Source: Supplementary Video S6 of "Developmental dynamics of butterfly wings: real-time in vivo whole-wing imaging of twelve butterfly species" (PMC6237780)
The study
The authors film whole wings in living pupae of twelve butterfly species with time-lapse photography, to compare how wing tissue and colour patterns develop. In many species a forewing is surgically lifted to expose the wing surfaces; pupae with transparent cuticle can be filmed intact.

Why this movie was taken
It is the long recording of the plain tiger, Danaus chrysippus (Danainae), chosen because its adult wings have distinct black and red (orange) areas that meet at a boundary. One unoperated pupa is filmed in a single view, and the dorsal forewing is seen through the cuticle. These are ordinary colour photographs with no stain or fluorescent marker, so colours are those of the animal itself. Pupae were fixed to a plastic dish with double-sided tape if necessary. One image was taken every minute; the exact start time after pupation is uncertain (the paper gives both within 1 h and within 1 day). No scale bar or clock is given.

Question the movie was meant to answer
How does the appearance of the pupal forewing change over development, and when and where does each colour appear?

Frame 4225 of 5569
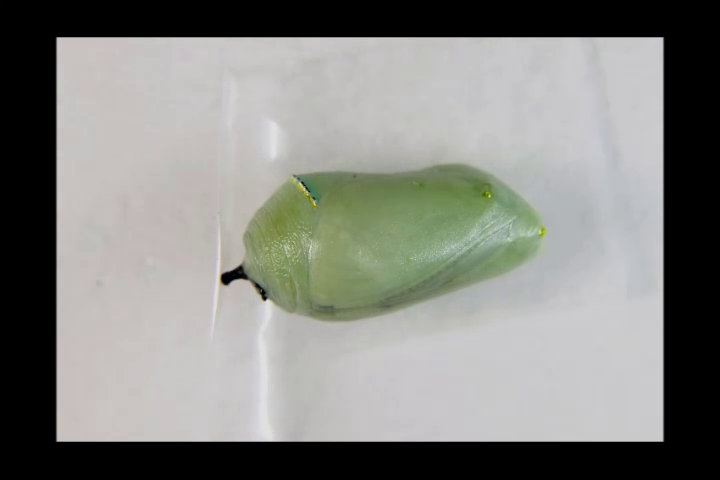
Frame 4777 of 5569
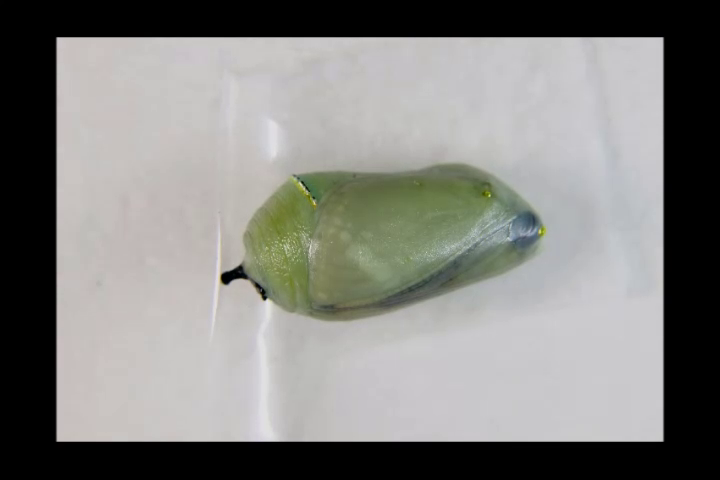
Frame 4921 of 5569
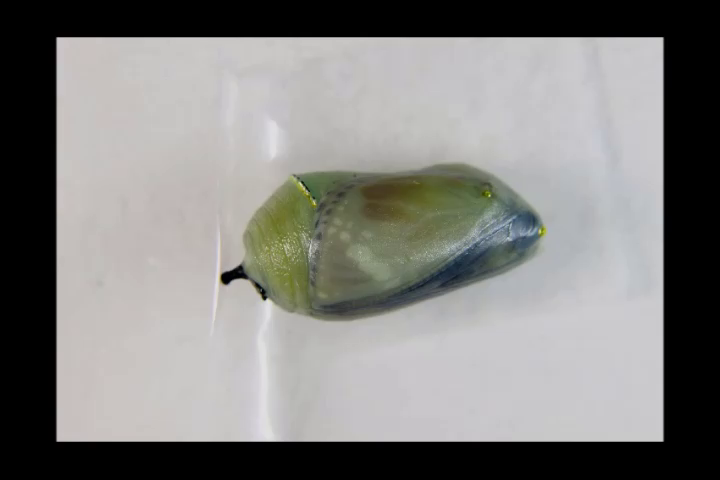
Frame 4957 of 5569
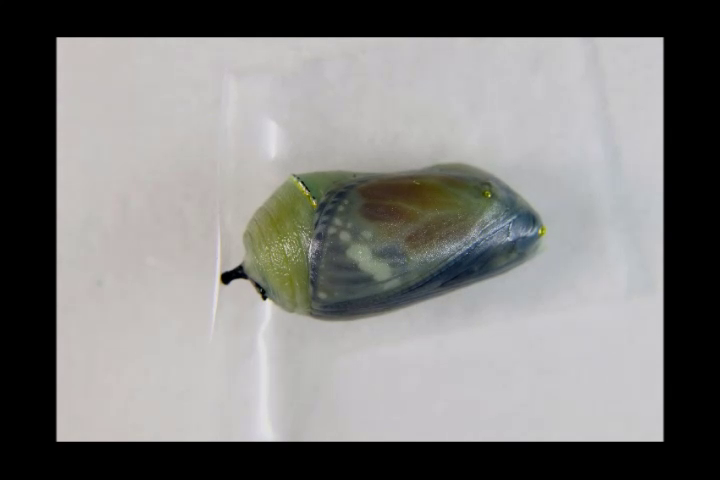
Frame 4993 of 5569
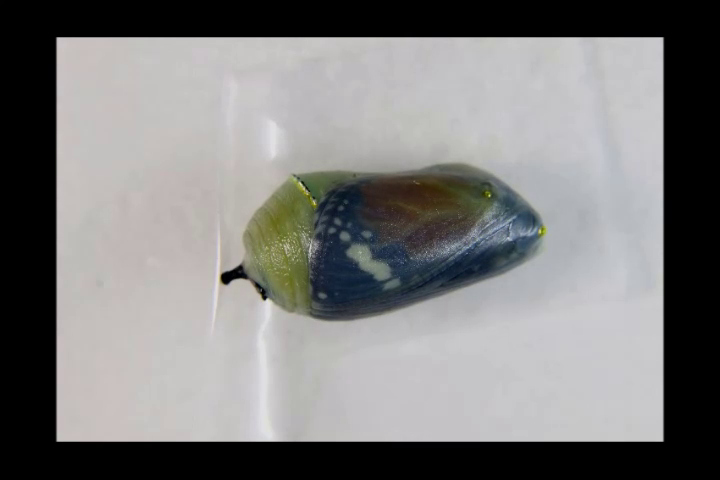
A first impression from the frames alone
A hazy layer may form before pigmentation and clear from wing tip to hinge before eclosion. Seen: at 4137 the wing is dull olive and the appendage streaks are dark and crisp. At 4225 the same tissues look paler, milkier and softer, which reverses the dulling trend, while the surroundings look similar. New dark areas then appear slate-blue (4773-5091) and lose their blue between about 5091 and 5173, near the hinge last. White elements change little. Known: a turbid layer over a dark surface looks blue, and insects fill the space under the old cuticle with moulting fluid and later resorb it. Inference: moulting fluid or partly digested cuticle may create the haze, and its resorption may produce the second blackening step without new melanin. The notes treat the late blue loss but not a matching onset. A change in exposure or compression between 4137 and 4225 is the main rival.

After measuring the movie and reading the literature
Blue tint sweeps off wing before butterfly emerges
In one filmed plain tiger pupa, a blue tint over the dark wing cleared from wing tip towards hinge in about an hour, some five to six hours before emergence; a second pupa lost its blue too, but without that sweep, and the cause is untested.

The wing of a late butterfly pupa is seen through its old skin, so a change in colour may belong to the wing or to what lies over it. The decisive test, peeling the case at the blue stage, could not be run, and the one repeat test of the moving front came out against it. The first reader proposed a haze that forms about frame 4137-4225 and clears about 5091-5173. Only the second half survives.

No haze forms where claimed. After correcting for exposure flicker, head, hinge, distal wing and orange area show no step (within 0.4 grey level, errors 0.4-0.7), the area by the white band becomes slightly darker, and appendage streaks gain contrast throughout. Sampled neighbouring frames look alike. Background flicker of 2-3 levels could mislead someone comparing two stills.

The late change is real in this pupa. Black areas rest at slate blue (RGB 20/29/43 at 5041-5061), then fall to almost pure black by 5161. The loss moves from tip towards hinge in about 30 frames, near one hour. It follows position (correlation 0.83) rather than the time of first darkening (0.16). Black and orange scales lose it together at three of four positions with enough pixels; at the fourth, orange lags by 8 frames. One white band loses blue in the same interval while its red rises (21 pixels), and its edges sharpen although marks on the case do not, with some sharpening beforehand.

These facts lean towards removal of a blue-scattering veil. Other measurements do not: orange loses more red than a uniform veil explains, and the fitted slope slightly exceeds one, so late pigment or scale maturation remains open at about 30%. Moulting fluid and digested cuticle are natural candidates, since most moulting animals reabsorb this fluid, but neither was seen.

A second plain tiger, S7, also passes from blue to black, half complete near frame 620, but smoothly and without the sweep. Thus blue loss is seen in 2 of 2 plain tigers and the sweep in 1 of 2. D. genutia gives at most a faint sign, and Ideopsis shows none clearly by eye. I claim nothing beyond these pupae.

The source paper pictures the change in Fig. 6a,b but the text read does not discuss it. The general process is known; what is new is its measured course in one animal. Interest is modest: blackening seen through an intact case should not be read as pigment alone without checking.

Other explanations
1. Late scale maturation or further melanin (about 30%). For: orange deepens beyond a uniform veil, slope above 1, S7 black decays smoothly without a sweep. Against: white loses blue while its red rises, edges sharpen, and first-darkening order does not predict the second loss. Not excluded; needs the case peeled.

2. Change within the pupal cuticle itself, such as digestion or water loss (overlaps with the main reading, not separable here). For: yellow ridge marks fade about 5150-5210, just after the blue. Against: in S7 they fade slowly and mostly after about 880, when blue is nearly gone.

3. Exposure, focus or drift in the late step: not supported. Background constant, drift 0.2 px or less, case marks not sharpening.

4. Haze forming at 4137-4225: not supported for any lasting step; flicker of 2-3 levels or single-frame compression can account for the impression.

5. Air entering under the case: a later event, brightening after about 5240; this cause is also inferred.

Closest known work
Nearest for the event: PMC6237780 (source, opened). Same animals and panels; blue-to-black is pictured, not described or measured.
Nearest for the process: PMC9750870 (opened). States that non-eusocial Ecdysozoa reabsorb moulting fluid before ecdysis and that moulting fluids degrade old cuticle. Differs: ants, fluid chemistry and social use, no optics.
PMC3931798 (opened): pupal wing time-lapse of Junonia orithya; pigment deposition said to continue until just before eclosion, which favours the melanin rival; exposed hindwing, no blue veil in the passages returned.
Listed only, not opened: PMC6876796, PMC4481267, PMC10161628, PMC7189656.
Left as new: measured timing, colour and spatial order of the blue loss in one S6 pupa, and the suggestion that part of the last blackening is optical. Eight searches gave no report of it. That milkweed chrysalises turn dark blue, then black, is common knowledge among rearers (from memory, a lead only).

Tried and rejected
Haze onset at 4137-4225 (step test and streak contrast). Focus, drift and exposure as cause of the late step. First darkening order as predictor of the second. Repeat of the sweep in S7: failed (rho with x -0.07; rho with y 0.57, possibly glare near the curved edge). Gold ridge fading as a marker of the same event: not coupled in S7. The region named white_band in a check lay mostly on black wing, and the S7 regions of a check were partly misplaced, so conclusions about white and black use the masks of checks. S8 is limited by a saturated background and raised black level. Not run: S11 measurement, same-species lifted-wing control, case peeling, imaging of the gap.

